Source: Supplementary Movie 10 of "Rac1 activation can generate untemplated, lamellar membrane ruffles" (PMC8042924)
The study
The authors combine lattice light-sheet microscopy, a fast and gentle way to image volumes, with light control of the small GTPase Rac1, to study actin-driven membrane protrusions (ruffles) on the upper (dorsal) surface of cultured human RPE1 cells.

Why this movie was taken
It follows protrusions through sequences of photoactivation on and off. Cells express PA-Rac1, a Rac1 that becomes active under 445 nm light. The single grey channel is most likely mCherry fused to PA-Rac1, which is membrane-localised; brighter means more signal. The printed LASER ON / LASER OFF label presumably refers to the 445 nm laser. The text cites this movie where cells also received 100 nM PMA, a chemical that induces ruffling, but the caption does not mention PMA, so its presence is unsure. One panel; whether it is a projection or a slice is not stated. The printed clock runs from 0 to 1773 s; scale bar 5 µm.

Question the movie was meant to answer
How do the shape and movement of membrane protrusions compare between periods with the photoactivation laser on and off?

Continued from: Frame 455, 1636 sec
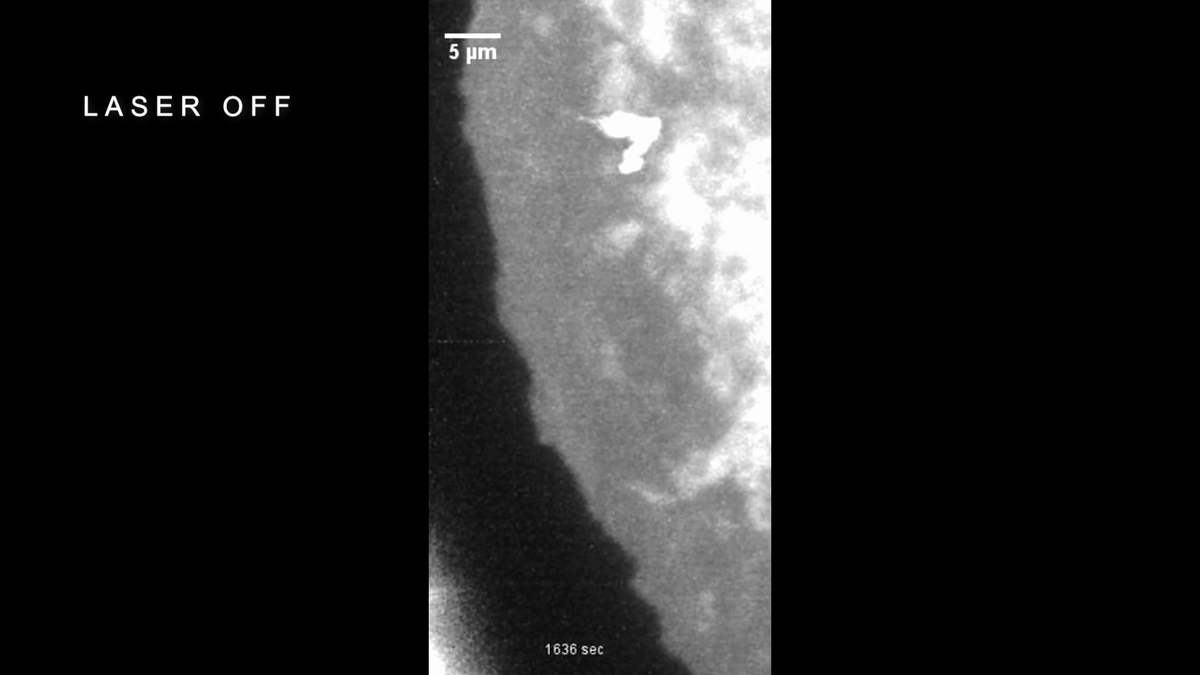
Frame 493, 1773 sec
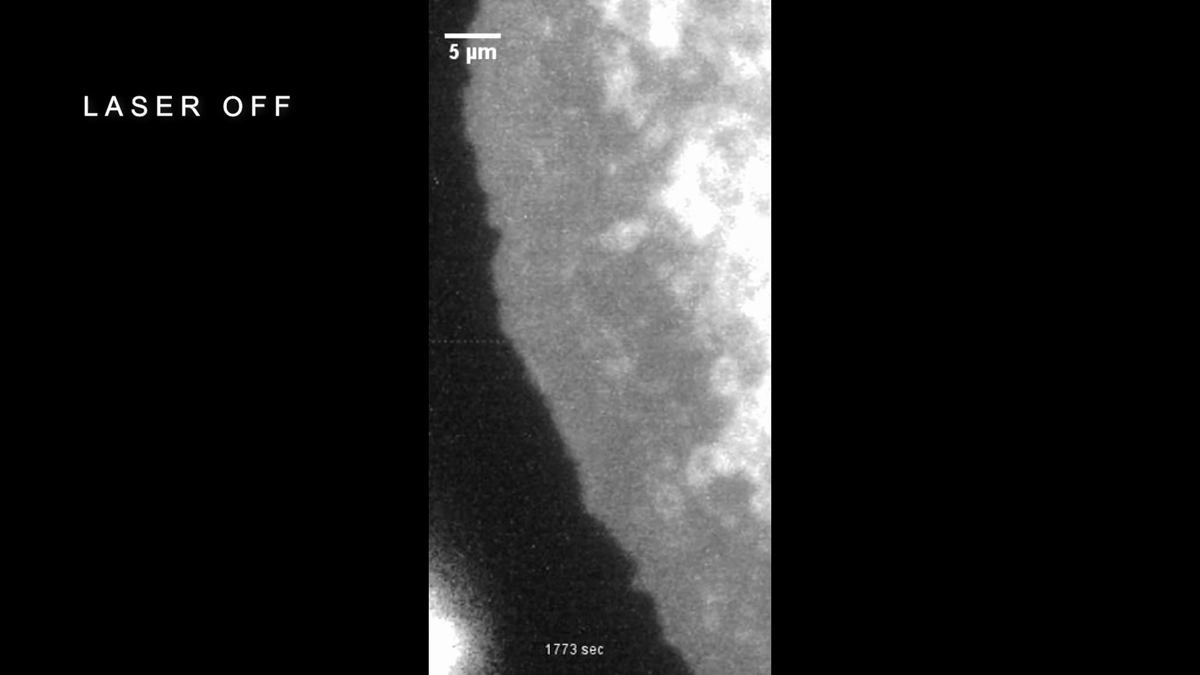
The cell clears its last ruffle remnant in this view and ends nearly flat, about 930 s into darkness. The thin strand outlasts the fading I described at 1636 s: it lengthens to about 5 µm, and its tip swings about 3 µm along the flank toward the free edge by 1725 s. It then shortens quickly and is gone by 1773 s, probably as the fold loses its remaining branched actin. The knot beside it shows a dark-centred ring again by 1695 s and keeps it after the strand has gone, which favours a macropinosome over a passing fold, though sealing is unproven. A second, faint ring about 2 µm wide lies near the strand's former position; its origin is unclear.

The edge still fills and reopens notches 1–2 µm deep without refolding, so limited actin assembly persists at the margin. Ring-like vesicles in the interior also persist, while the bright drifting body is gone by 1654 s.

Overall, light coincided with longer, continuous ridges, but ruffling survived minutes of darkness. The late quiet fits declining Rac1 signalling; without a final reactivation, fading PMA effects, phototoxicity or intrinsic quieting remain possible.

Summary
Rac1 activates WAVE and Arp2/3, which build branched actin against the membrane. In this RPE1 cell, edge sheets spread, lift into ruffles and move inward, probably on retrograde actin flow, then flatten or break up. During the first light period (0–101 s), the cell protruded in some places while folding in others. Darkness did not stop this: a lamellipodium spread sideways around 202–226 s. Brief reactivation (309–386 s) brought longer, smoother ridges. The dark period that followed brought a broad sheet by 517 s, as the old ridge moved inward. In the third light period (565–844 s), a ridge lined about three-quarters of the margin by 630–670 s, relapsed, then lined nearly all of it by 743 s and began releasing before light-off. In the final darkness, the upper margin flattened by about 1088 s. A lower-flank ruffle persisted until about 1523 s, and its last strand disappeared by 1773 s. Endogenous Rac1 probably sustained the dark activity, helped by PMA: Supplementary Movie 8, captioned with 100 nM PMA, appears to show this same cell.

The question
The movie answers partly. In light, ridges became longer and more continuous: the share of visible margin carrying a bright ridge reached about 89%, 77% and 98% in the three light periods, and fell to about 26%, under 5% and nearly zero in the dark ones. In darkness, edge fringes merged into broad, flat lamellipodia while older ridges moved inward (410–517 s). Light did not push the edge out on balance; the visible cell area shrank between the start and end of each light period and grew most in the second dark period. Movement depended mainly on whether a ridge had left the margin. The long ridge of the third light period crept at about 1 µm/min to 916 s, then swept inward at about 2 µm/min in the dark, whereas a ridge already travelling at 2–4 µm/min did not clearly change pace when light returned at 565 s. The contrast is imperfect. In the dark, ridges re-formed along about 60% of the margin by 303 s and a ridge about 16 µm long was present at 1314 s, while sheet formation began in light at 827 s. The flat cell at 1773 s fits fading Rac1 activity, but there is no later reactivation, light-insensitive control or PMA-free comparison, and the 3D companion movie shows a ridge lasting longer just beyond this view. Grainier late frames could also hide weak ruffles.

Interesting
First, membrane cups repeatedly opened, filled in or collapsed without visible sealing (166–226, 559–595 and 797–940 s). Some may be failed macropinocytic cups; in macrophages, PA-Rac1-induced cups stall while light is on, and after light-off some close but many do not form typical macropinosomes (PMC8203412). Yet the companion movie's caption describes collapses leading to macropinosomes, so some filling-in could be closure. Fluid-phase dextran plus a PIP3 reporter and three-dimensional views would separate these.

Second, ridges moved inward while the outer edge advanced little (410–517 and 743–1029 s), then a late ridge became almost stationary after 1237 s. Edge assembly may balance retrograde flow, which later slows. I am confident about ridge movement, but flow is inferred. Actin speckle tracking with Arp2/3 or myosin II inhibition could separate these contributions.

Third, edge notches kept filling and reopening after ruffling faded (1636–1773 s). Lamellipodial assembly may need less Rac1 activity than lifting and folding, or adhesion may hold the sheet down. This is tentative. Graded photoactivation with a Rac1 activity sensor and adhesion marker, followed by late reactivation, would distinguish a threshold from adhesion, bleaching or phototoxicity.

